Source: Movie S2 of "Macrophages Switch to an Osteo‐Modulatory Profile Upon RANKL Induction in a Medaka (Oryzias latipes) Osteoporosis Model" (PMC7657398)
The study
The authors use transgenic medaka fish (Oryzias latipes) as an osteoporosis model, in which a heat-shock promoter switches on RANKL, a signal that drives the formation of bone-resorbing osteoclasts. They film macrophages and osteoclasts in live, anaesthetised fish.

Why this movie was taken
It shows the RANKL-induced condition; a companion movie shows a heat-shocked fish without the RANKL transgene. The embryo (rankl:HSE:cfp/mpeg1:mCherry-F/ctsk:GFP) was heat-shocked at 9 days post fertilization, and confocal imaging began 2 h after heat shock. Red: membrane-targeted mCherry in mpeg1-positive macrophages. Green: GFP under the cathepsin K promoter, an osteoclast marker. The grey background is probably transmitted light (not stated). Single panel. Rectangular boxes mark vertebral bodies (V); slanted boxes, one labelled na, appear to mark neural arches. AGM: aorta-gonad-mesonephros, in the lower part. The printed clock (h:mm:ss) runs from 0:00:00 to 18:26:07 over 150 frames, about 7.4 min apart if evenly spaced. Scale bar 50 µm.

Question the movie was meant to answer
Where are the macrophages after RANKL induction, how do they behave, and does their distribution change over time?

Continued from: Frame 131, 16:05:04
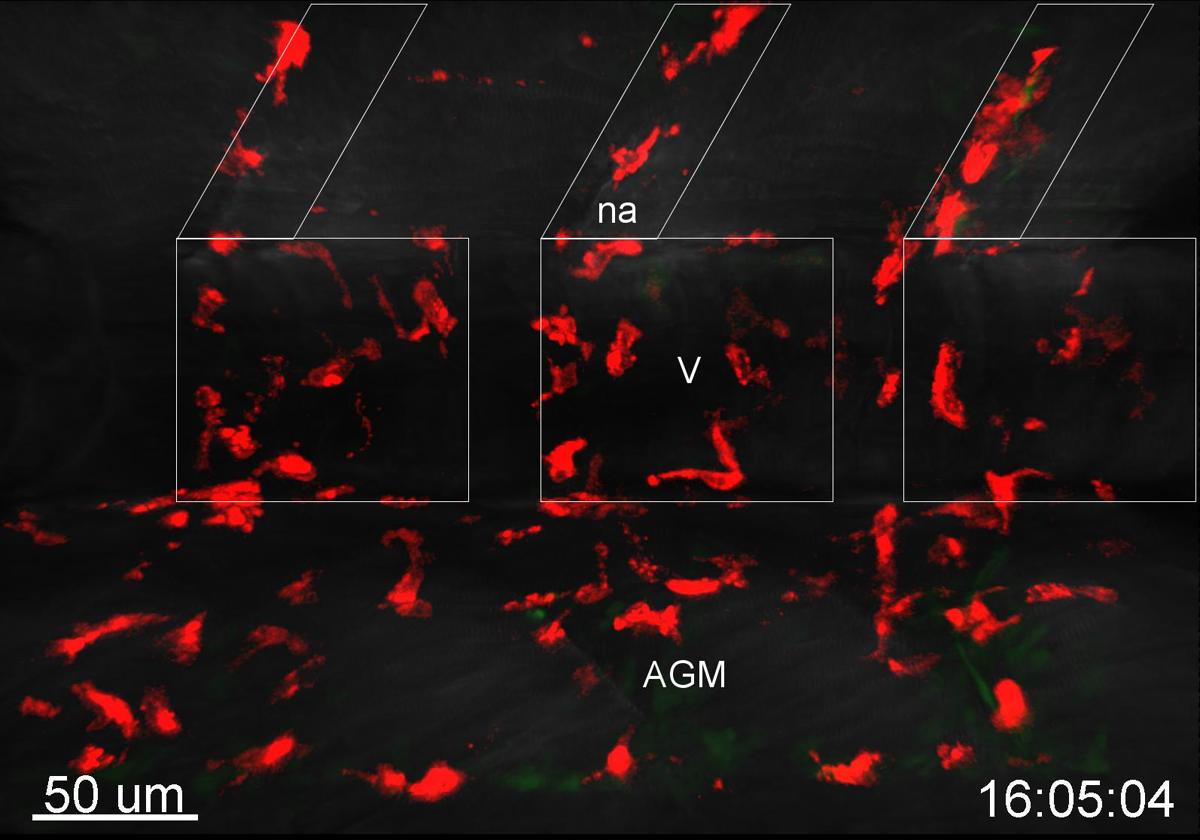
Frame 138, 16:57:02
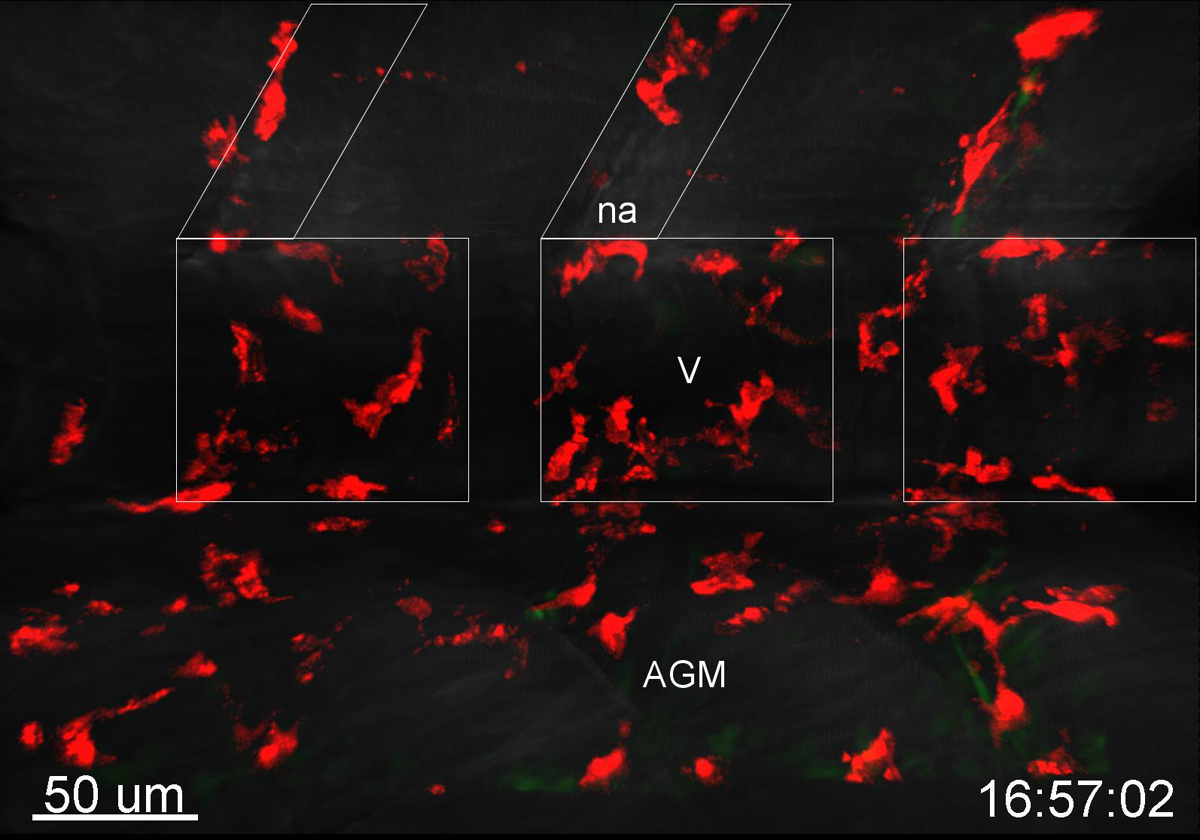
On the labelled body, a cell carrying both markers now moves, the best evidence yet that a macrophage is becoming an osteoclast. Its cathepsin K reporter signal and mCherry puncta shift together about 10 µm ventrally, mostly within a quarter hour, and the mCherry then fades to a few puncta. Joint movement argues against chance overlap with a stationary source. Engulfed reporter-positive material is an alternative, and CFP co-expressed with RANKL could add to the signal.

Macrophages also go back from bone as well as arriving: one departure can be followed at the former pair's vertebral body, where the last note could only infer it. From the group on its ventral edge, a macrophage pushes toward the AGM at about 37 minutes, hangs below the edge by 45, and by the end appears as a separate branched cell roughly 20 µm beneath it. Others stay on the edge, so neighbours facing similar surroundings behave differently.

Supply to the crowded body continues. A macrophage column spans the gap from the AGM for at least half an hour, then the gap clears as cells lie along the ventral edge, probably after entering. Its arch briefly holds a long chain, then the base empties and a macrophage appears on the body's dorsal edge, consistent with descent from the arch. The arch reporter streak is exposed unchanged as cells move off it.

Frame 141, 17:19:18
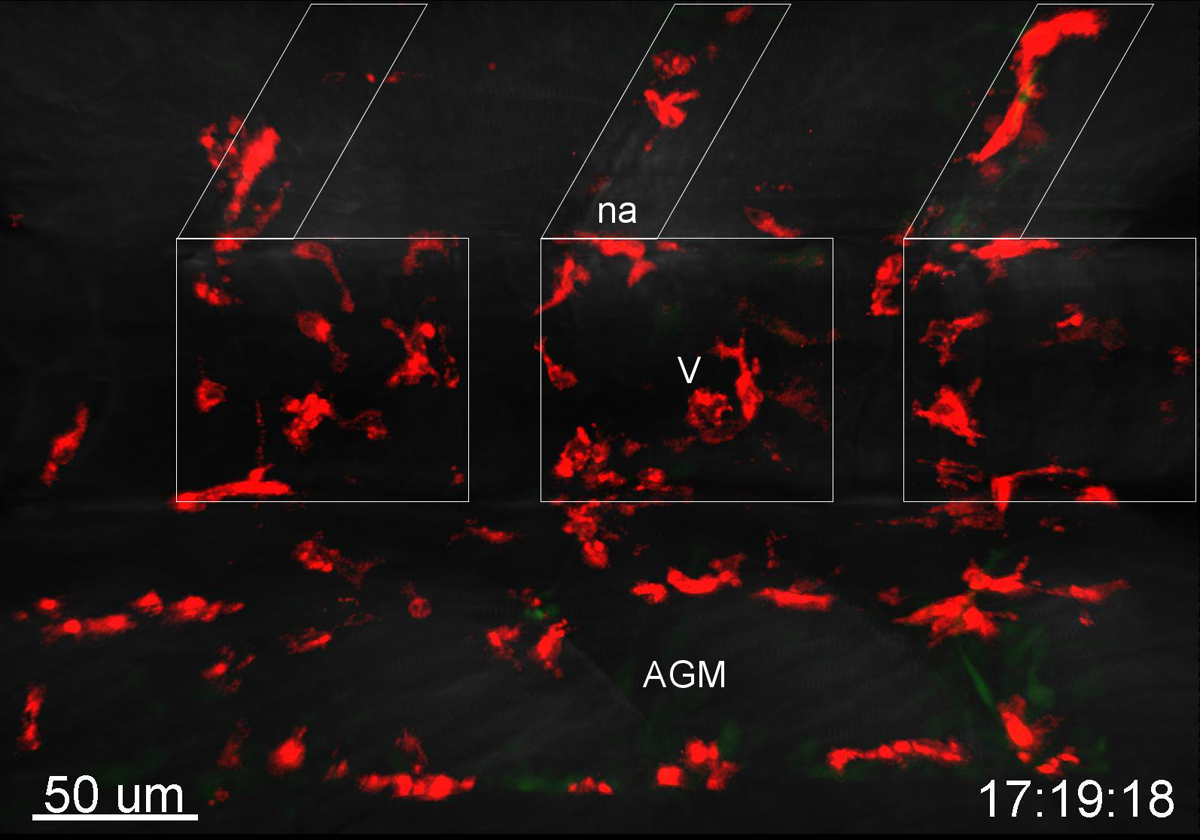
Macrophages keep supplying bone from the AGM while those already there move inward and change shape. Below the labelled vertebral body, a macrophage crawls about 20 µm dorsally over the whole interval and ends in a short column against the ventral corner. On the former pair's body, a cell leaves the ventral edge in the second half, probably moving about 25 µm into the body, as its neighbour slides along that edge and sends up a thin process. At that body's arch, separate macrophages join and shift toward the base.

On the crowded body, one macrophage curls into a ruffled, ring-like form and becomes branched again within minutes. A similar ring appears late on the labelled body, so this shape is probably transient membrane folding rather than an osteoclast's sealing ring.

Several AGM macrophages line up end to end, perhaps along a vessel or tissue boundary. The crowded body's arch cells reconnect over the unchanged cathepsin K reporter streak. On the dorsal labelled body, the reporter-positive cell that had moved stays put with little mCherry, and a dim, elongated macrophage nearby now shows weak reporter along its length. Conversion, if this is it, affects a few dim, slow cells, not the bright mobile ones.

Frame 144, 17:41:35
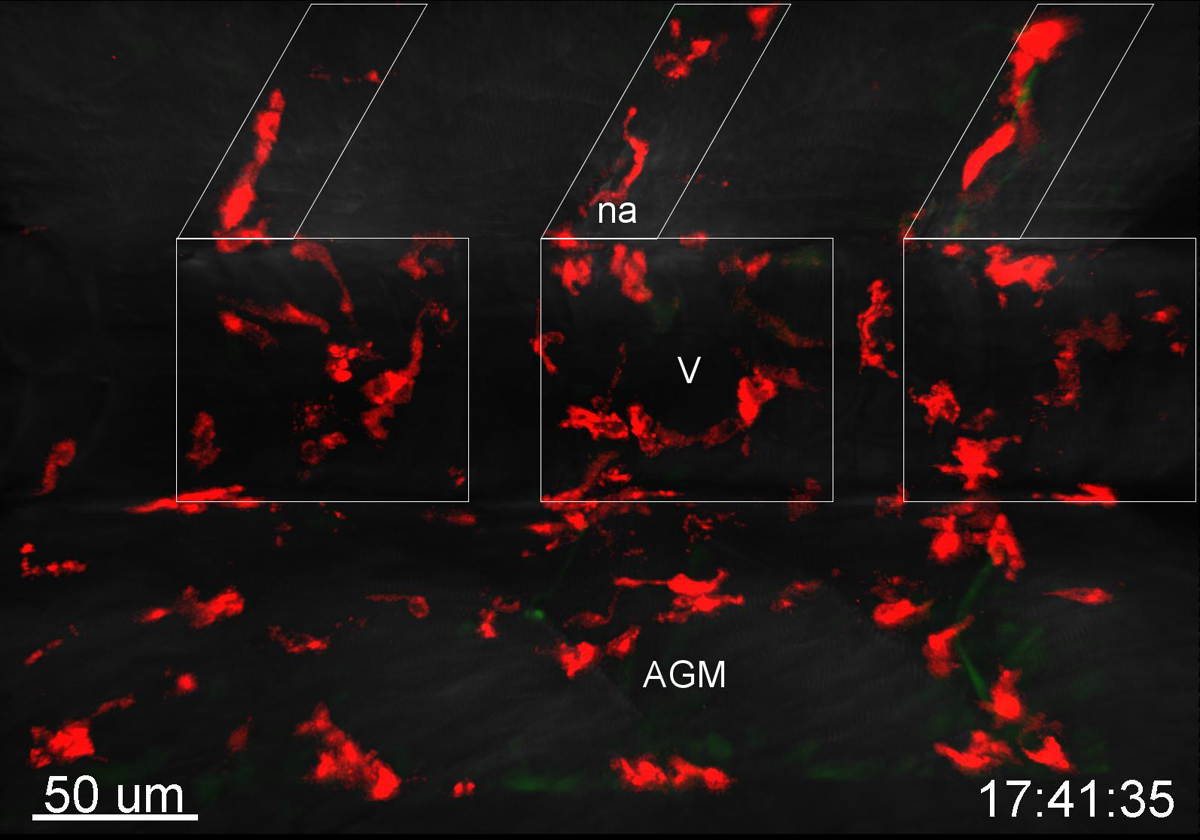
Macrophages leave the crowded vertebral body's surface as others approach it. Two cells there shift about 15-20 µm ventrally one behind the other, while the macrophage straddling the ventral edge moves down into the gap over the whole interval and ends about 15-20 µm lower. Meanwhile an AGM macrophage rises to just beneath the same edge, so a column across this gap need not mean one-way supply.

On the labelled body, the ring-like macrophage collapses within minutes and is probably part of the thin arc that then links ventral cells to a compact neighbour. This supports transient folding. Cells from its ventral corner also move inward, and one on its arch lengthens and slides about 15 µm toward the base.

At the former pair's arch, macrophages join into a strand. The AGM's end-to-end row breaks up within minutes, so that alignment was brief. The cathepsin K reporter streak at the arch is unchanged. The dim elongated macrophage on the dorsal labelled body keeps both mCherry and reporter and stays put, while a bright macrophage comes to touch the reporter-positive cell beside it, so candidate osteoclasts remain under inspection by patrolling cells.

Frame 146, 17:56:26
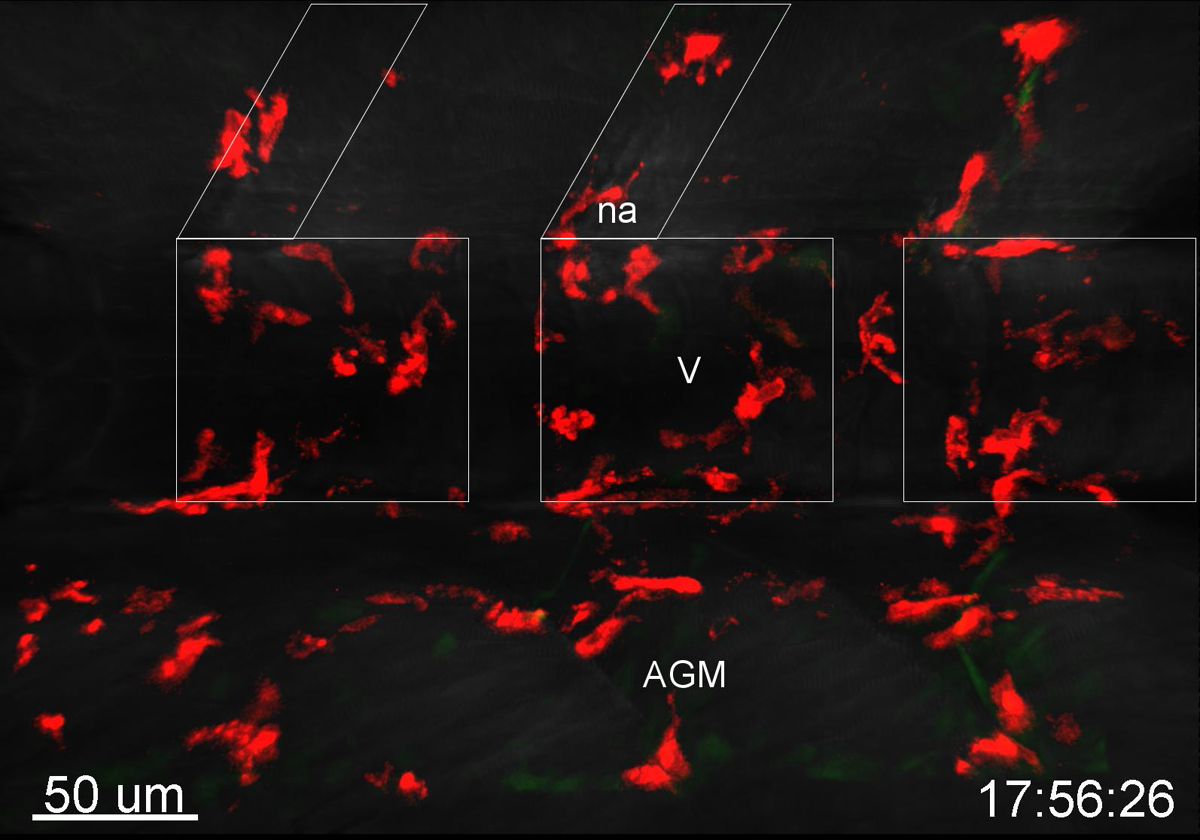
Macrophages again move onto bone, from below and from above. At the crowded vertebral body, one in the gap stretches across the ventral edge within minutes. It ends mostly inside, roughly 15 µm higher, as a macrophage already there shifts dorsally. Below the former pair's body, an AGM macrophage elongates up to the ventral edge. The gap then clears and a dorsal process rises from that edge, which suggests entry, although the cell could have fallen back. The strand on that body's arch folds and splits into two parallel cells as its basal piece extends onto the vertebral body's dorsal corner, so it was a temporary contact.

On the labelled body, the thin arc breaks: one part stays with the compact neighbour, while another probably becomes the cell now near the ventral edge. The dim elongated macrophage there keeps its weak cathepsin K reporter signal.

An AGM macrophage overlaps a small reporter-positive spot that was present before it arrived, so this is not conversion. The arch streak is unchanged as nearby cells separate.

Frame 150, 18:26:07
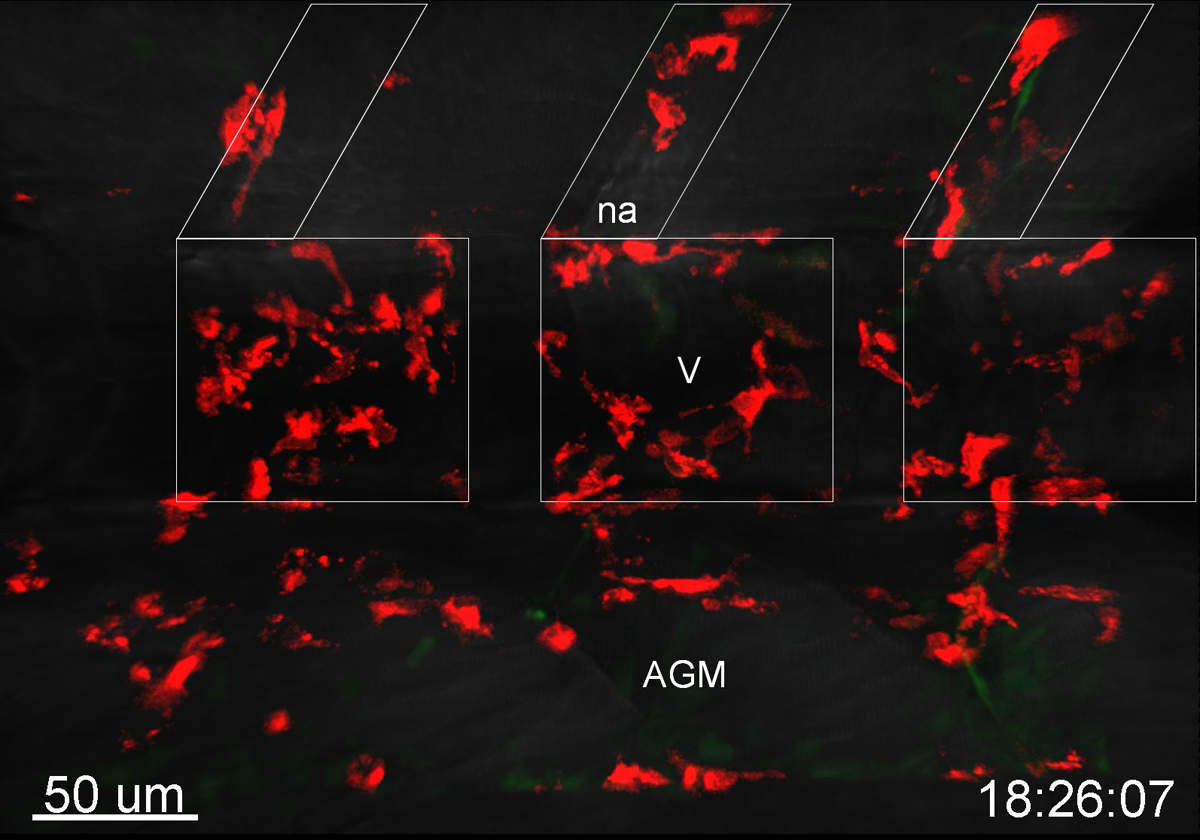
Macrophages fill the former pair's vertebral body, ending the movie with one of its densest groups on bone. The process rising from its ventral edge is replaced within minutes by a cell about 20 µm farther dorsal, supporting the entry suspected last time. Others gather beside it, and by the end another sits at the ventral edge; cells already on the body also spread inward.

At the crowded body, the macrophage that had mostly entered extends back into the gap within minutes and stays straddling the edge, so crossing is not commitment. On the labelled arch, a basal macrophage apparently climbs about 30 µm away from bone. The AGM macrophage leaves the reporter-positive spot, which stays put while being covered and exposed again.

After 18 h, macrophages cover about 2.5 times more of the three vertebral bodies than at the start, and about a third less of the AGM, yet nearly all remain mobile. The heat-shocked companion fish without RANKL keeps only a few macrophages near its column for 12 h, which supports RANKL-driven recruitment, though one fish each is thin evidence. On the dorsal labelled body, at least two cells still combine mCherry with weak cathepsin K reporter, one of them now sending a process dorsally. They are probably osteoclasts at the start of conversion; the rest of the macrophages show no reporter.

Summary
Macrophages patrol a trunk in which the AGM, vertebral bodies and neural arches exchange cells. From other work, RANKL drives this lineage toward cathepsin K-producing osteoclasts. Two hours after heat shock (0:00:00), macrophages are concentrated in the AGM, with few on bone. By about 1:50 they are crawling, branching and clustering mostly within the AGM. Between 3:35 and 5:04 a chain of macrophages links the AGM to one vertebral body and cells move onto it; a single cell crosses to the former pair's body at about 5:30, the labelled body is probably supplied the same way by about 7 h, and larger bursts reach the former pair's body from 9:30 to 15 h. Cells also come down from arches, cross intervertebral regions and return to the AGM, first seen completely at about 7:20. A long macrophage band forms at one arch by 12:00 and later breaks up. By 18:26 macrophages cover about 2.5 times more of the three vertebral bodies than at the start, and about a third less of the AGM. From about 13 h, faint cathepsin K reporter signal builds in a few dim, slow cells on the labelled body that also carry macrophage mCherry; the bright, mobile macrophages show none.

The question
After induction, macrophages lie mainly in the AGM (0:00:00), then increasingly on vertebral bodies. Coverage of the three bodies rises in two steps, by about 6 h and again at about 15 h, with local ups and downs; the former pair's body goes from two main cells to a crowd, while the arches gain little overall. The macrophages stay highly motile, extending processes, forming temporary contacts and moving both onto and off bone. The movie therefore answers location, behaviour and redistribution clearly in descriptive terms, although overlap in the image does not prove contact with bone. As to cause, the companion heat-shocked fish without RANKL keeps only a few macrophages near its column for its 12 h, with no comparable filling. That supports RANKL as the driver, but it is one fish per condition, displayed differently, and there is no pre-induction frame.

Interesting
1. Macrophages repeatedly line up in temporary chains across the AGM-to-bone gap (3:50, 14:58, 16:05). They may follow a vessel, a matrix track or each other. The chains are clear; their cause is a guess. Vessel labelling, single-cell photoconversion and chemokine-receptor inhibition would test this.

2. Neighbouring vertebral bodies fill at different times, and the gain in covered area on bone exceeds the loss from the AGM. Local cues or bone maturity could set attraction, and division on bone, arrival from other tissue or spreading could supply the excess. I am fairly sure of the asynchrony, less of the budget, since cells could be missed out of focus. Three-dimensional tracking with a division marker, labelled osteoblasts and mineral in several fish would test it.

3. A few cells on the labelled body may be caught at the start of osteoclast conversion. One moves about 10 µm with its reporter and mCherry together at about 16:25, then loses most mCherry; a dim elongated macrophage keeps both markers from about 17 h. Joint movement makes chance overlap unlikely, but engulfed material or CFP co-expressed with RANKL could contribute. Confidence is moderate. Other signals are stationary: an arch streak present from the first frame that brightens over the first 7 h or so, a spot and a thin process in the AGM that brighten from about 7 to 11 h on, and ventral patches. These could be resident reporter-expressing cells or autofluorescence, which pigment cells show in this channel [PMC4770141]. Spectral unmixing, reporter-only siblings and tracking the same cells past 30 h would distinguish these.

